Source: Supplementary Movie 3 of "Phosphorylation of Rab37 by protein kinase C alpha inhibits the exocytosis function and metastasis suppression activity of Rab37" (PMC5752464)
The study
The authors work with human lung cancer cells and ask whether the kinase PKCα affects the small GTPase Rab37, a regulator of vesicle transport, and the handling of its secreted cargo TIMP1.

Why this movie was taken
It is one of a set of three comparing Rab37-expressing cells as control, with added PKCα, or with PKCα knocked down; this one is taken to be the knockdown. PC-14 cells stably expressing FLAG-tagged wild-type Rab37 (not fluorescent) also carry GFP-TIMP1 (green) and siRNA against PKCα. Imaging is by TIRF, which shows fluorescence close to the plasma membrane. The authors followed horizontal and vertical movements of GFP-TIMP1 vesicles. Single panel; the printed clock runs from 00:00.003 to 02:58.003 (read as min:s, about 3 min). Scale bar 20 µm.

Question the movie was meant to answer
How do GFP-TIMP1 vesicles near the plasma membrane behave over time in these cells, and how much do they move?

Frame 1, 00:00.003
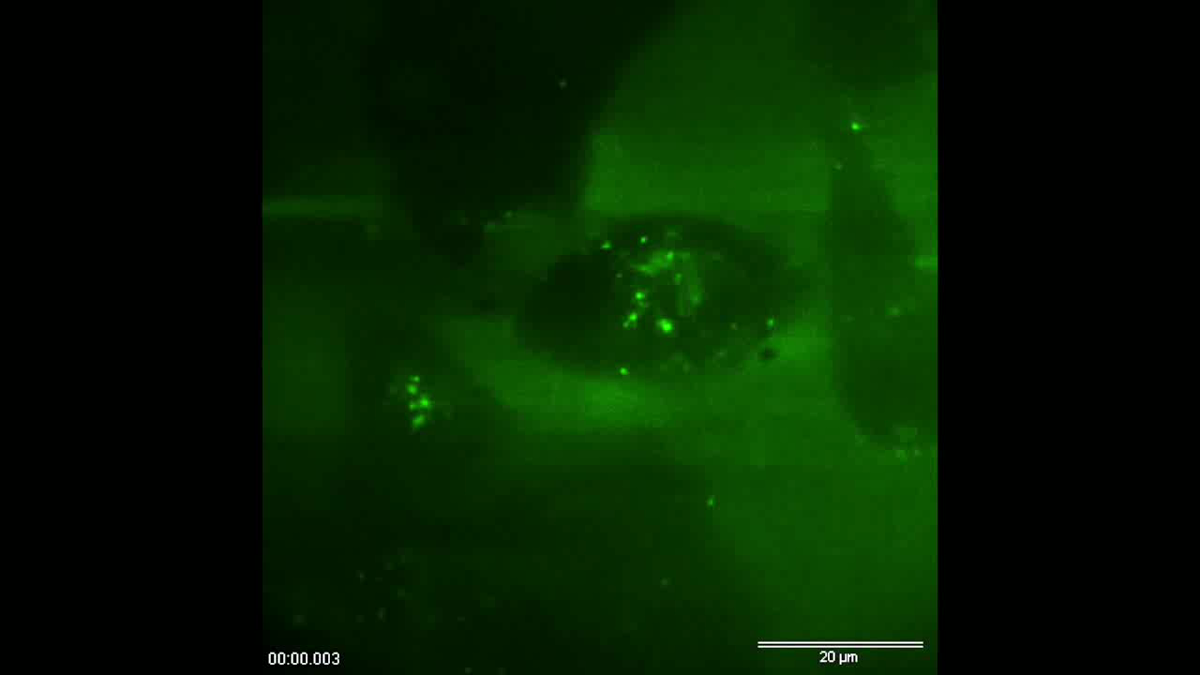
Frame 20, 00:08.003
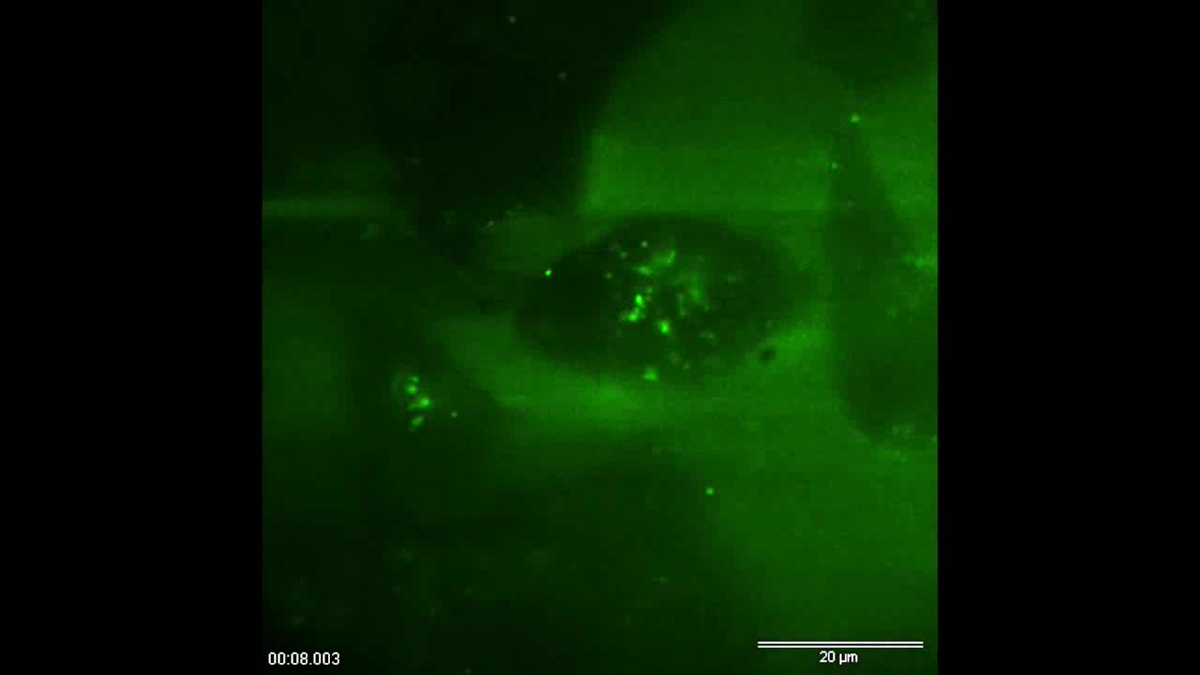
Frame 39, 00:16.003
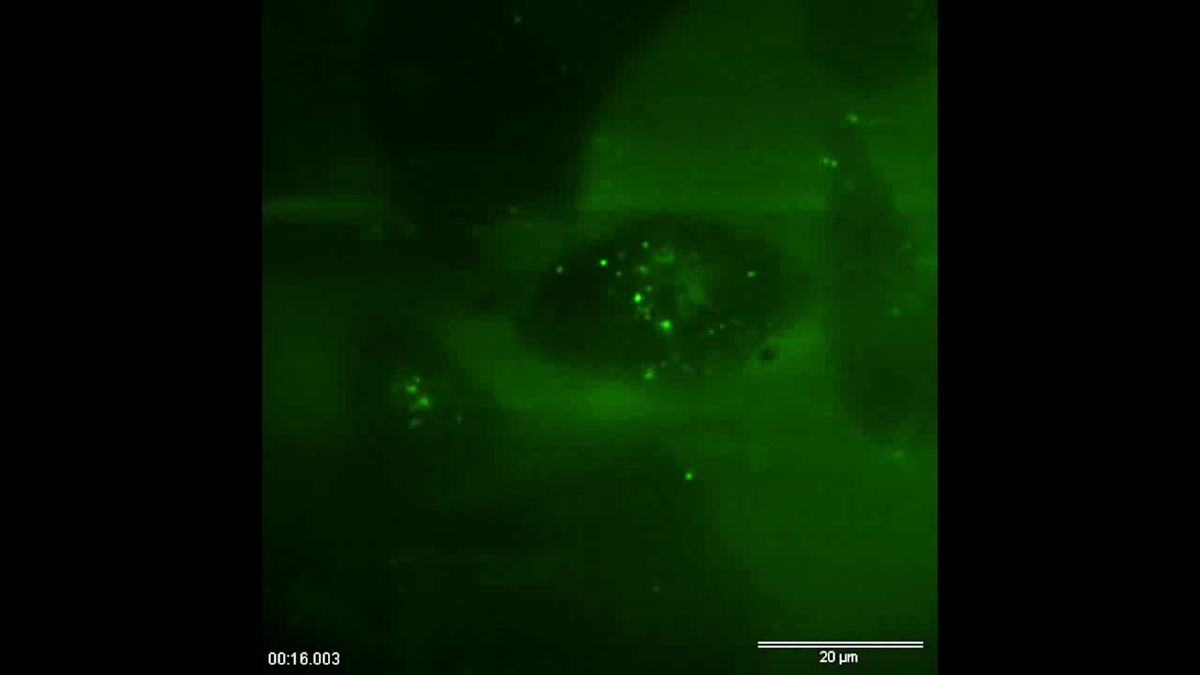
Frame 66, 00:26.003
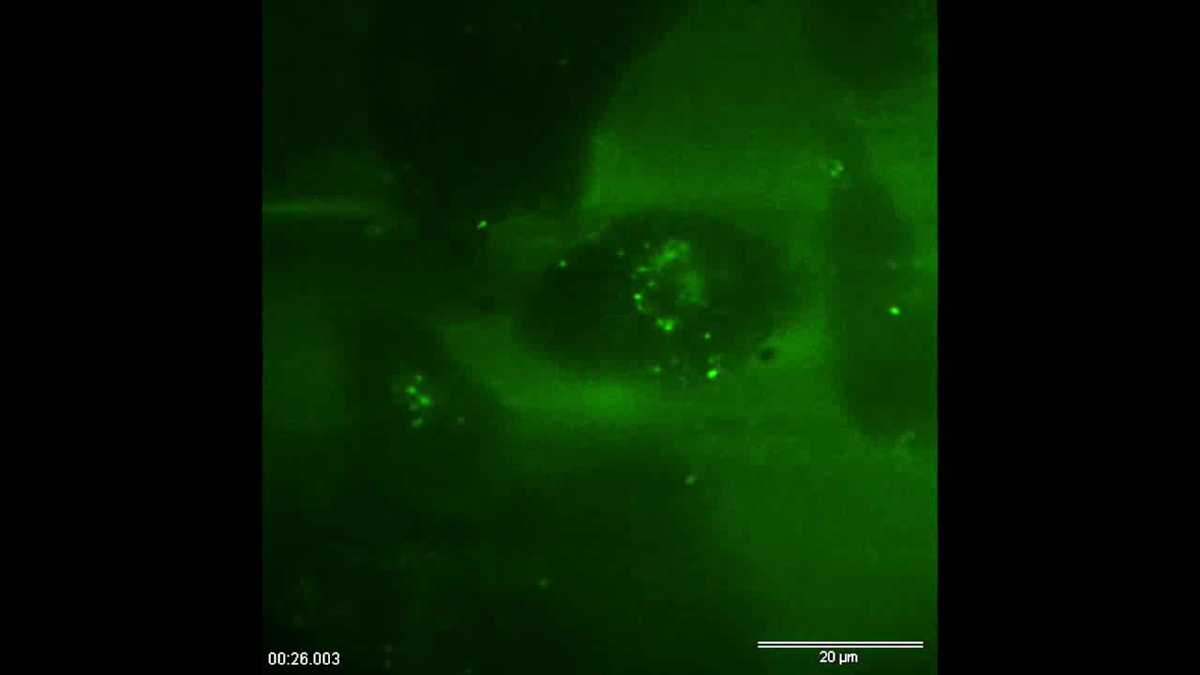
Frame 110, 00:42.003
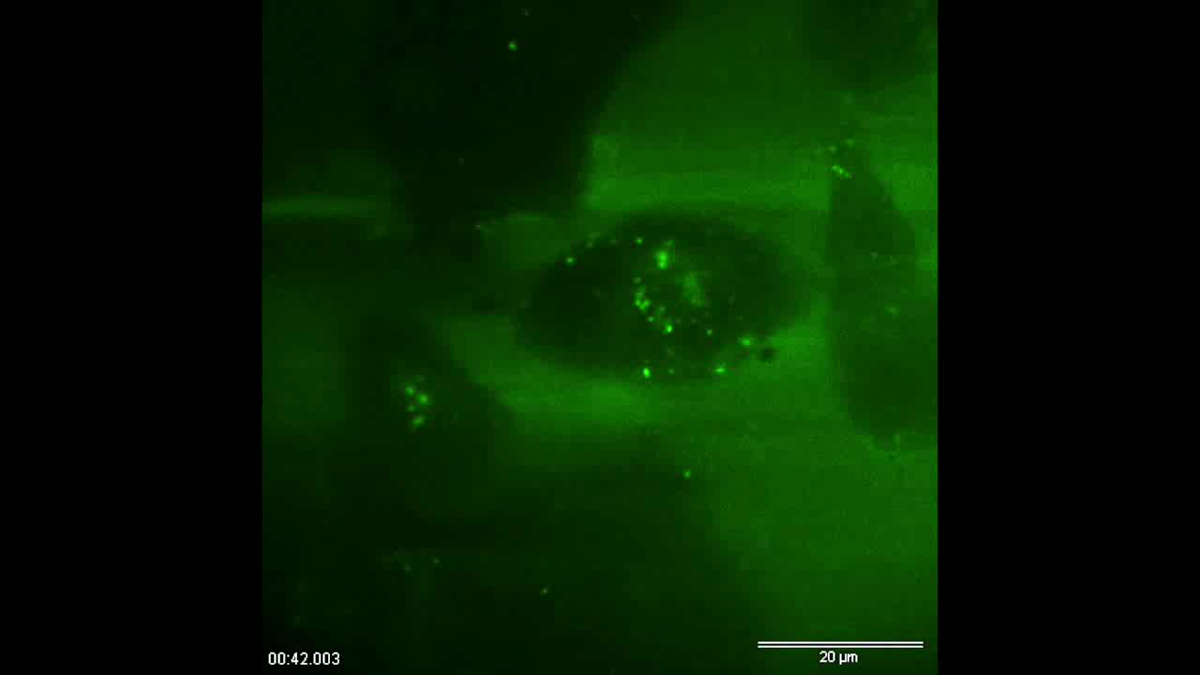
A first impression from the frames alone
One carrier shows a near-complete life history: short directed run, abrupt stop, about 75 s parked, then loss within 2 s. The notes report this vesicle in separate pieces (notes 2, 8 and 11). Put together, it moves about 3 µm in one direction, mostly from 8 to 16 s. It then keeps within roughly 0.5 µm of one spot until about 86-90 s, with a brief dim spell near 62 s, and is missing at 92 s with no visible fade beforehand. Run, arrest, long residence and sudden loss is the order expected of transport, tethering and fusion. That makes it a better fusion candidate than the slowly fading carriers. It is isolated, so neighbours are unlikely to be confused with it. Inference: retreat or a fast run within the 2 s gap would look the same, and the dim spell leaves some doubt about identity.

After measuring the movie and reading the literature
A vesicle runs, parks, blinks, then vanishes
One glowing cargo vesicle at a cell edge runs about 4 micrometres, hovers at one spot for about 75 seconds and vanishes between two images, but it had also vanished once before and come back, so the film cannot show whether it released its cargo or slipped back inside.

What cannot be tested comes first: whether this vesicle fused. Images come every 2 s and the tag is plain GFP, so release, inward retreat and a fast run can look the same. The claims below concern 1 vesicle in 1 movie.

The vesicle is real and isolated. It lingers faintly for 4 s, brightens about eight-fold, travels 3.8 µm in ten seconds at roughly 0.4 µm/s and stops. From 16 to 90 s it stays within a median 0.27 µm of one place. At 92 s it is gone, and the site stays empty to 176 s.

Two parts of the first description need correcting. The "dim spell" at 62 s is a complete absence: all five copies of that image are blank, and an artificial spot one-fifth as bright would have been detected. A bright spot is back 2 s later within about 0.2 µm, while neighbours did not dim. Chance refilling of vacated sites is 7 of 213 site-images here, so one vesicle is likely but not proven. There is also an earlier fall to about a quarter of usual brightness at 28 s, with full recovery. Movement toward and away from the glass is the simplest cause, but is inferred.

Does this history count against fusion? Partly. Four of 28 isolated parked spots in this movie blanked for one image and came back, so vanishing alone is not an ending. But all four had first dimmed to 0.37-0.58 of their usual brightness, including this one at 62 s. Its final loss came from 1.47 times its usual level, and it did not return. That measurement goes against my retreat reading, and I leave retreat (about 42%) and fusion (about 38%) almost level.

Similar endings occur elsewhere. Abrupt losses were 5 of 31 isolated parked ends here, 2 of 41 in the control and 0 of 29 with added PKCα. With one movie per condition and an inferred label, this says nothing about PKCα.

The paper describes horizontal and vertical movement and shows four vesicles of the central cell for 24 s; this one lies outside the box. Supplementary Figure 3 is electron microscopy and fractionation. The nearest paper opened, PMC4256261, proves run, pause and exit with a pH-sensitive reporter in virus-carrying vesicles; disappearance by slight axial movement is a known limit of TIRF (PMC9478610). What remains new is one TIMP1 example with a long, interrupted stay. Imaging at 5-20 frames per second with pH-sensitive TIMP1 would settle it.

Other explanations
1. Fusion at 90-92 s, about 38%. FOR: run, stop, loss; no dimming beforehand, unlike 4 of 4 reversible blanks; among 8 ends not back in 12 s in this movie, 7 ended at 0.85x their median or more, though one of these (5.97x) is probably a linking error. Only 3 of 28 ends here, and 0 of 25 and 0 of 18 in the other movies, reach 1.4x. AGAINST: no puff seen, which is uninformative at 2 s; the ring excess at 92 s (3.8) is within earlier values (3.8 at 60 s, 7.1 at 82 s); the ghost in frames 244-248 looks like compression residue.
2. Fast sideways departure within 2 s, about 9%. AGAINST: no spot above DoG 8.8 within 45 px (5.5 µm) later.
3. Extracellular or edge-attached particle detaching, about 8%. FOR: it lies on the footprint border; no cell marker. AGAINST: directed 3.8 µm run.
4. Focus, drift or display artefact, about 3%: drift at most 0.5 px; neighbours unchanged; gain corrected.
Separate identity question: different vesicles before and after 62 s, about 10%. Chance re-occupation of vacated sites in this movie was 7 of 213 site-images, 3.3%, which favours one vesicle but does not prove it.

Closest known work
Nearest: PMC4256261 (opened): virus-carrying secretory vesicles run directly to the exit site, pause about 9 s, then exocytose. Same order; differs in that a pH-sensitive tag proves fusion and the pause is much shorter. What is left as new is only one GFP-TIMP1 example with a roughly 75 s, interrupted stay and an unproven ending.
PMC9478610 (opened): insulin granules under TIRF; small axial moves hide granules, 2% stay over 25 s, inward departure is common. Same ambiguity; different cell.
PMC1876815 (opened): scores exocytosis as loss in under 200 ms and reads slower loss as retreat; 2 s images cannot make this distinction.
PMC6605799 (opened): post-Golgi carriers run to secretion hotspots by focal adhesions. No adhesion marker here.
PMC7710357 (opened): Rab6 vesicles show an intensity peak just before fusion in TIRF; here the last image is bright, but sampled 2 s apart.
PMC8690922 (opened): Rab37 TIRF with CHI3L1, horizontal and vertical shifts.
PMC9717497 (opened): Rab37/TIMP1; TIRF for Rab37-LC3 only.

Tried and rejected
Focus loss at 62 or 92 s: other spots unchanged; correlation with neighbours -0.07. Drift: at most 0.5 px. Display scaling: corrected. Missed detection: synthetic spots of amplitude 20 stand out at 62, 92 and 94 s. Cargo puff: no ring excess beyond earlier images, uninformative at 2 s. Split remnants at 92 s: constant through frames 244-248, gone at 249, taken as codec residue. My first reading that the 62 s and 92 s vanishings were alike: withdrawn, since 62 s followed dimming and 92 s did not. Trackers break this spot at 62 s; one loss called returned in a check (122 s) looks permanent in a check, and one track in a check (end ratio 5.97) is probably a linking error, so counts are approximate. Condition effect: not claimed, one movie each.

